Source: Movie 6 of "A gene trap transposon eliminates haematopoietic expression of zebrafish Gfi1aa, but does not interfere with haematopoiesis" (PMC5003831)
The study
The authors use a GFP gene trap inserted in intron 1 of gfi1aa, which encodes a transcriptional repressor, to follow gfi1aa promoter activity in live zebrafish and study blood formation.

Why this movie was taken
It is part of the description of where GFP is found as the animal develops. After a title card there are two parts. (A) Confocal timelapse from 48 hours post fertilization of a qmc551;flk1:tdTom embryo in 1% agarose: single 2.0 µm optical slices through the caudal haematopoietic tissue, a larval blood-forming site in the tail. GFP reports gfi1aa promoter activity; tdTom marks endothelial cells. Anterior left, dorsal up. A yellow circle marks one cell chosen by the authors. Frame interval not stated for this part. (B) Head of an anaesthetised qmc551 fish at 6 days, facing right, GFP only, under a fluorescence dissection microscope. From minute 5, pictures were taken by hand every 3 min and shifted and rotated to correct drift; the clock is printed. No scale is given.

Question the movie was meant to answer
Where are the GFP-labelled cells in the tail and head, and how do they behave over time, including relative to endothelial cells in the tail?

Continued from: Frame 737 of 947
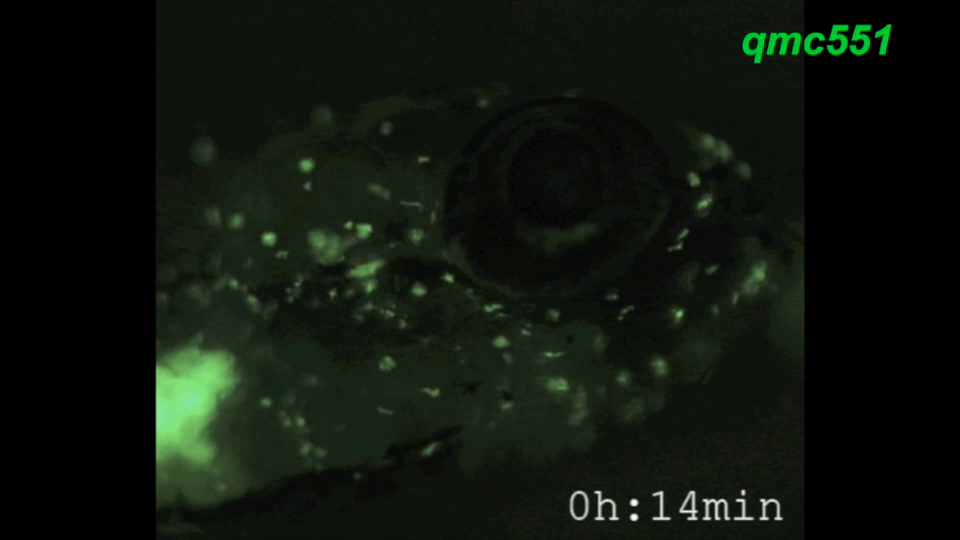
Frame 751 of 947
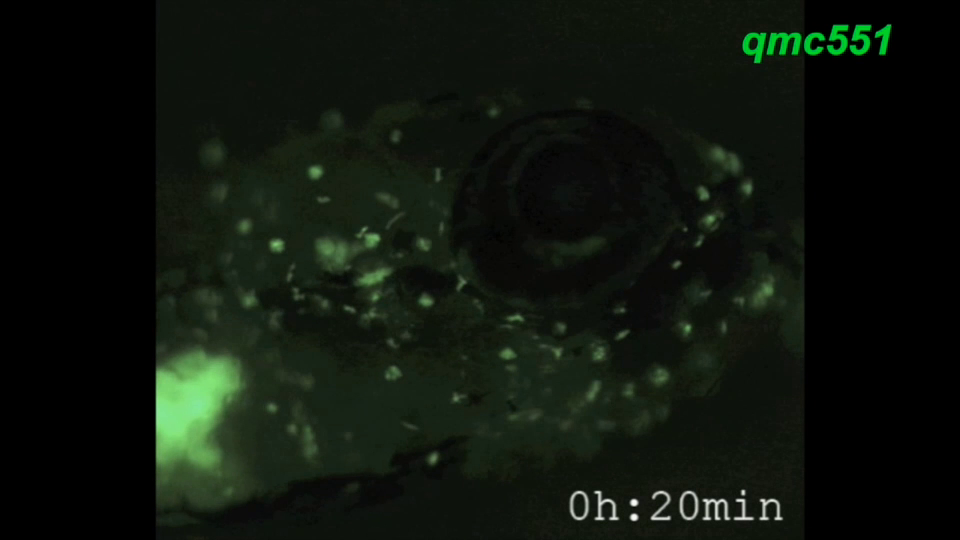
Small gfi1aa-reporter cells keep migrating through the head. After allowing for the whole head's forward and ventral shift, the two cells that separated earlier both advance toward the snout. With the same assumed eye width, each covers roughly 25 µm in 6 min, about 4 µm per minute. The leading cell is faster than in the previous 6 min, and the follower shortens at 17 min and stretches again by 20 min. Moving the same way does not prove they signal to each other; they may share a tissue path.

Behind the eye, a threadlike cell bends at 17 min and lies obliquely farther back by 20 min, if it is the same cell. Another turns from lengthwise to nearly upright, and one at the eye's rear margin becomes branched. Such bending and branching fits leukocytes feeling their way through tight spaces, but does not distinguish neutrophils from macrophages.

The multi-lobed spot and the group below the ear stay fixed. Spots below the eye and near the heart change too, but focus, jaw movement or heartbeat could explain those.

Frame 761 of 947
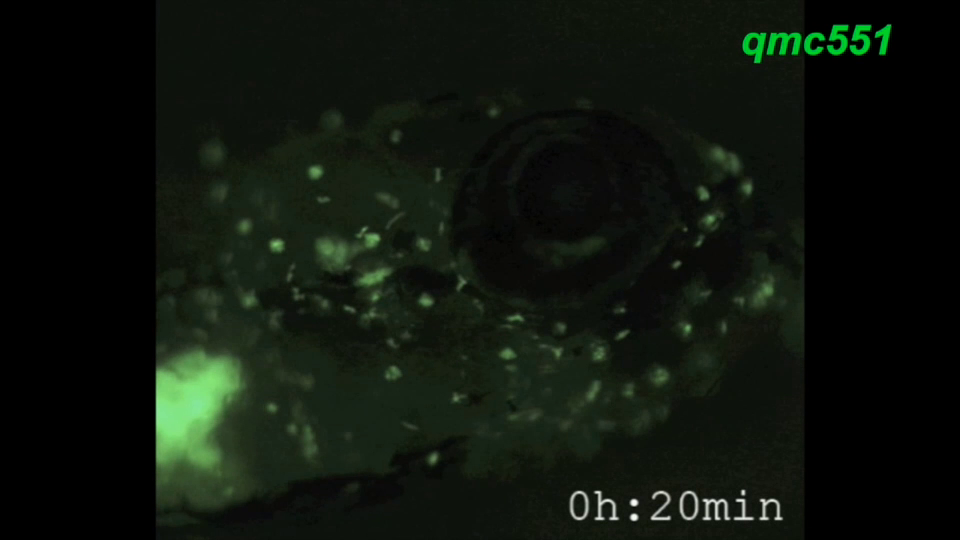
The gfi1aa-reporter cells show no new behaviour here, because the 20-min picture is held and no biological time passes. The bent thread behind the eye and the branched cell at its rear margin have therefore not stopped crawling; their next positions are simply not sampled yet.

The held picture does help to separate the two populations by form. With the same assumed eye width, the slender cells are about 20 µm long and only about 5 µm wide, as expected of leukocytes stretched in tissue. Many brighter spots around the eye, jaw and rear of the head are instead compact, about 15–20 µm across and well separated. That spacing resembles the head lateral line, where neuromasts are distributed over the skin, and supports hair cells as probable sources of the fixed signal. The larger blurred group behind the eye looks divided into lobes, which could be an inner-ear sensory patch, but thymus is not excluded.

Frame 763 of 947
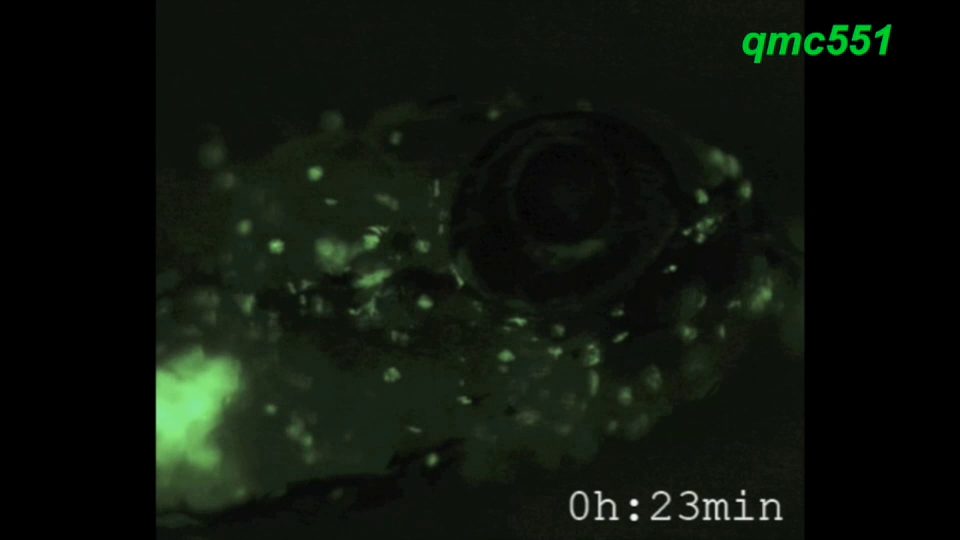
The gfi1aa-reporter cells around the eye keep crawling, each at its own pace and in its own direction, which fits leukocytes patrolling tissue rather than being carried by flow. Taking the eye as about 300 µm wide, an upright cell just behind it moves about 15 µm ventrally in 3 min (5 µm per minute), while a small cell in front slips only 6–7 µm back toward the eye and trails a thin tail. The branched cell at the rear margin draws out into a spindle along the eye's edge, and one below the eye pulls in its arms and rounds, probably as protrusions are withdrawn and the cells choose a path. The thread behind the eye is no longer recognisable, perhaps having shortened or left focus.

In front of the eye, small reporter cells now touch a compact group, whose smooth outline breaks into several lobes. That group may therefore itself be a cluster of leukocytes rather than a sensory organ.

Compact lower-jaw spots shift and blur together, so jaw movement or focus explains them better than crawling. The multi-lobed spot and the group below the ear stay fixed.

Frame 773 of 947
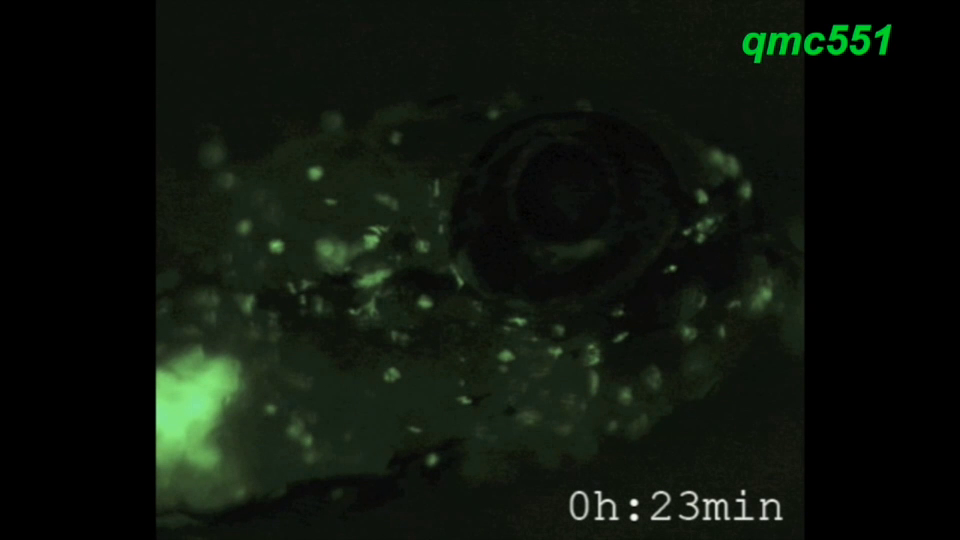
The gfi1aa-reporter cells show no new behaviour here, because the 23-min picture is held and no biological time passes. The spindle at the eye's rear margin and the upright cell above it have therefore not paused.

The still tissue around the ear does help with cell identity. Taking the eye as about 300 µm wide, an elongated patch just ventral to the large lobed group is about 45 µm long and looks finely striped. Hair cells packed side by side in an inner-ear sensory patch would give this texture, and it has kept its place since the first picture, so sensory epithelium is likely there, while thymus remains possible for the blurred lobed group. A bright spot dorsal to it carries short parallel streaks, but only a small shape-changing cell lay beside that spot in earlier pictures, so the streaks are more likely slender cells passing over it.

Just below the striped patch, a reporter-positive body extends several thin arms. That fits a macrophage better than a compact neutrophil, although two or three overlapping slender leukocytes would look alike.

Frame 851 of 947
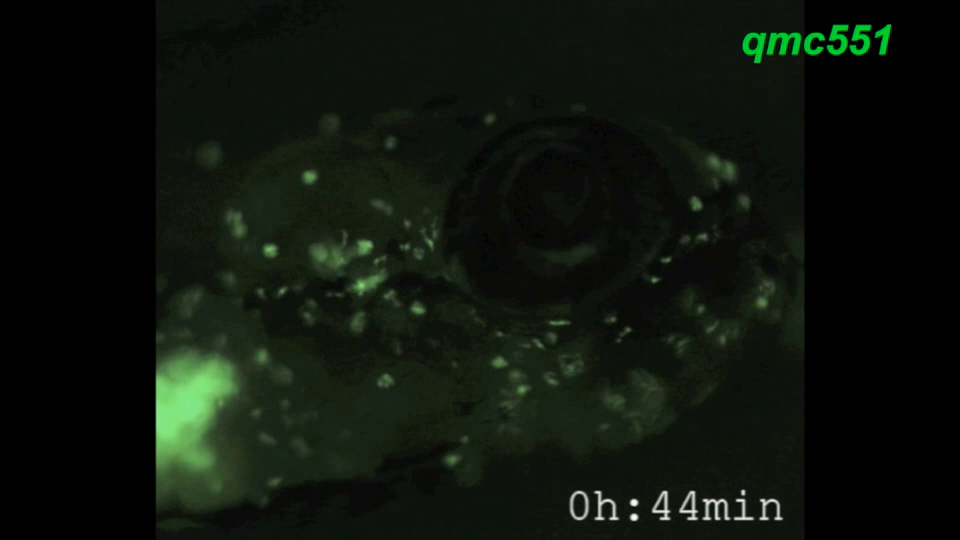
The gfi1aa-reporter leukocytes keep redistributing over these 21 minutes, while most of the probable sensory organs hold their places and the slender cells move across them. Behind the eye, slender upright or bent cells appear in changing arrangements, and by 44 min several lie close to its rear margin. Below the eye, a loose set of elongated cells forms by 26–38 min, then is rearranged, consistent with crawling through shared tissue spaces; a common attractant is only a guess.

In front of the eye, the lobed group stays together to about 32 min, then splits, and by 44 min only a few small separate cells remain there. It was therefore most likely a temporary leukocyte gathering, unlike the rounded patches above it, which do not break up.

The many-armed body below the striped patch breaks into separate pieces by 29 min and is no longer there by 35 min, when thin processes overlie the patch, so several overlapping leukocytes explain it better than one macrophage. The dorsal spot has lost its parallel streaks by 35 min and is compact. The multi-lobed spot and lobed group remain, while signals near the heart still change picture by picture, leaving crawling and heartbeat indistinguishable there.

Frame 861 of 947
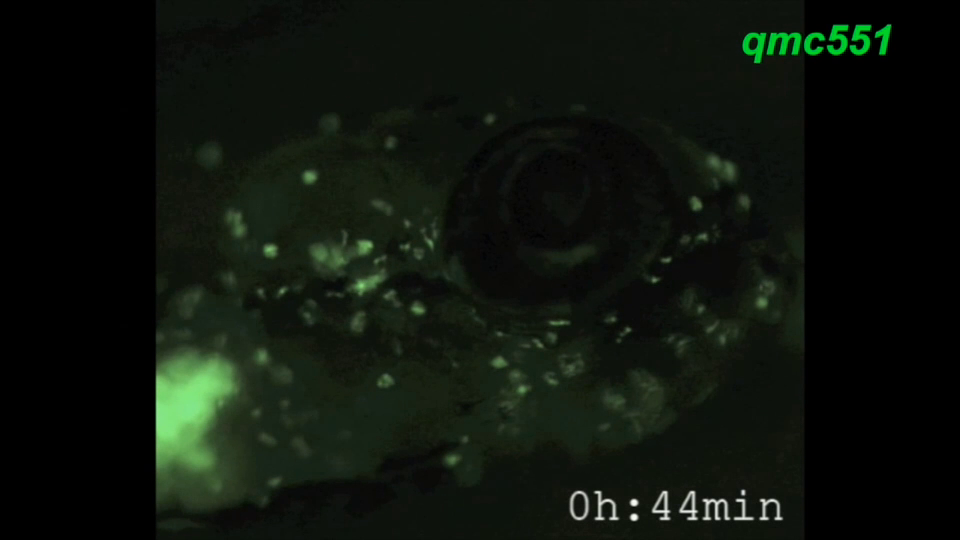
The gfi1aa-reporter cells show no new behaviour here, because the 44-min picture is held and no biological time passes. The slender leukocytes behind and below the eye have therefore not paused.

The held picture does support the sensory reading of some fixed groups. The multi-lobed spot in the gill-jaw region still has several small lobes packed together 44 minutes after the start, a persistence that crawling leukocytes would be unlikely to maintain. Other reporter groups, one below the ear and one below the front of the eye, also look like small rosettes with a dim centre. The one below the eye comes from a group whose cells changed arrangement in every picture since about 20 min, so it is more likely a gathering of leukocytes than a neuromast seen end-on; the one below the ear is undecided. The elongated patch ventral to the large lobed group remains after slender cells crossed it, consistent with a fixed inner-ear sensory epithelium, but no hair-cell marker confirms this.

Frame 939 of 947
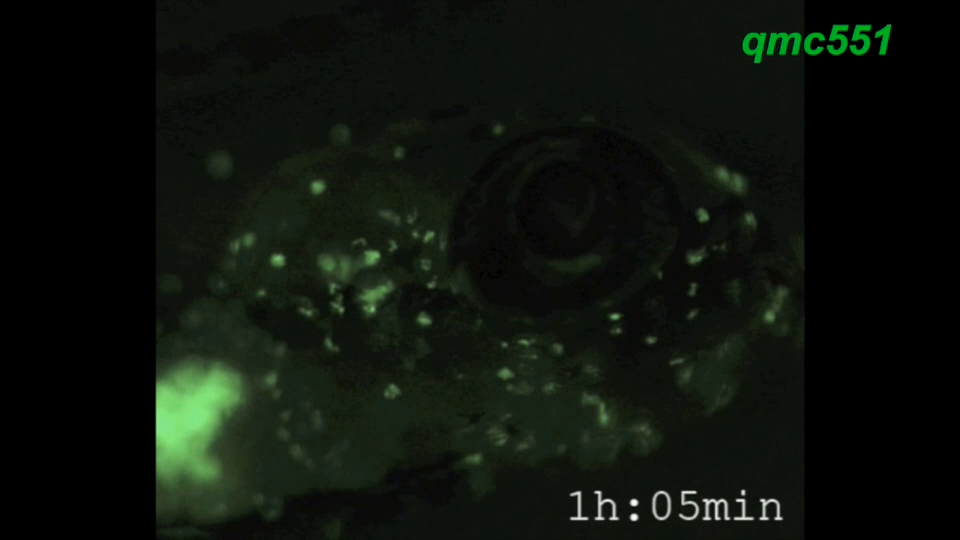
The gfi1aa-reporter leukocytes keep dispersing and regrouping through the head from 44 min to 1 h 05, while the probable sensory groups stay put. In front of the eye, a loose row of cells spreads out ventrally. Behind the eye, slender cells bunched at its rear margin scatter farther dorsally and back. Below the ear, curved and slender cells replace one another until several line up in a short upright chain, probably by sharing a tissue path. No common direction emerges, which fits patrolling better than recruitment to one site.

The rosettes below the ear and eye come apart, the one below the eye already at 47 min, as brief leukocyte gatherings would, although focus changes could contribute. The multi-lobed spot, striped patch and lobed group do persist, even as a slender cell seems to cross the lobed group near 53 min. An angular 40–45 µm body in the lower jaw at 1 h 05 is probably several cells end to end. Near the heart, crawling and heartbeat remain indistinguishable.

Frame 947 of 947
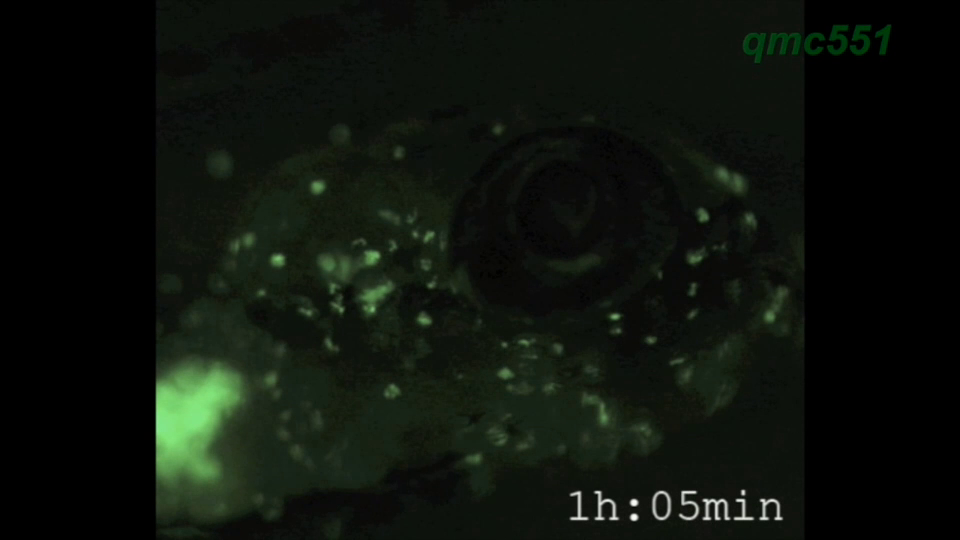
The gfi1aa-reporter cells show no new behaviour here, because the 1 h 05 picture is held to the end and no biological time passes. Only the printed line name fades; the reporter signal in the tissue stays the same, so nothing here bears on promoter activity.

The last picture leaves two populations in the 6-day head. Small, slender or irregular cells crawled between pictures at a few micrometres per minute, most likely as patrolling leukocytes. Compact groups that lasted throughout, such as the multi-lobed gill-jaw spot and several rounded patches around the eye and snout, fit neuromasts of the head lateral line, but without a hair-cell marker this stays probable, and thymus is not excluded for the lobed group. Compactness alone is not enough, since the compact group in front of the eye broke up into separate cells.

In the tail at 48 hours, some reporter cells lodged against endothelium for an hour or more while others moved through. Neither sequence shows that tail cells give rise to head leukocytes, nor a clear division.

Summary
At 48 hours, the caudal haematopoietic tissue houses many gfi1aa-reporter cells among tdTom-positive endothelial cells. In other work, such endothelium holds blood stem and progenitor cells while they divide and mature. The circled cell slid about 8 µm in the first 42 min, then stayed in an endothelial cup until about 1:23; by 1:26 it was no longer distinct in the slice. A similar cell sat on the anterior face of the same endothelium from 1:38 to about 2:26, but its identity is uncertain. Between 1:38 and 3:56, other reporter cells crowded beside the cup, thinned out and refilled the space. Some elongated and rounded between endothelial branches, probably crawling, while a few held their places. Endothelial cells also changed shape, so both the niche and its occupants were mobile.

At 6 days, reporter cells lay around the eye, jaw and gill region. From 0 to 65 min, small slender cells moved between pictures, at roughly 2–5 µm per minute if the eye is 300 µm wide, and are probably leukocytes. Many compact groups stayed fixed and probably include sensory organs; others were temporary gatherings of cells.

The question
The movie answers this partly. In the tail, reporter cells lie against, between and ventral to endothelial cells; some lodge for an hour or more while others move through (frames 119–615). Frame 433 shows several touching endothelium. A single 2 µm slice cannot separate departure from movement in depth, and no division was clear.

In the head, small cells scattered around the eye, jaw and gills change position and shape, while some compact groups persist (frames 675–947; compare 711, 763 and 947). One compact group in front of the eye broke into separate cells between about 32 and 44 min. Three-minute sampling leaves many identities uncertain, and heartbeat may move cells near the heart. Lineage, and any link between tail and head cells, remain unanswered.

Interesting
1. The thin dorsal lining carries GFP and tdTom along much of its length (frames 119 and 433) and is probably the floor of the caudal artery, since the aortic floor of this line looks the same in the trunk (Movie 3). Some of its endothelial cells may have, or recently had, gfi1aa promoter activity. I am fairly sure of the overlap, less of its meaning. Full-depth imaging with an endothelial nuclear marker and gfi1aa in situ hybridisation would test it.

2. One endothelial cell formed a ring around a 7 µm GFP-free space that opened by 1:38 and closed by about 2:20; a separate small hollow at its ventral end lasted longer, and a GFP-positive disc later lay within the cell. These could be a remodelling lumen, wrapping of a blood cell, or a nucleus low in tdTom. My confidence in wrapping is low; fast three-dimensional imaging with nuclear and membrane markers would separate these.

3. The multi-lobed gill-jaw spot persisted for 65 min while slender cells moved nearby. Hair cells in a neuromast are probable, not proven; gfi1aa is among the transcripts enriched in zebrafish hair cells (PMC5939014). Co-labelling with a hair-cell reporter and a neutrophil or macrophage reporter would test both identities.

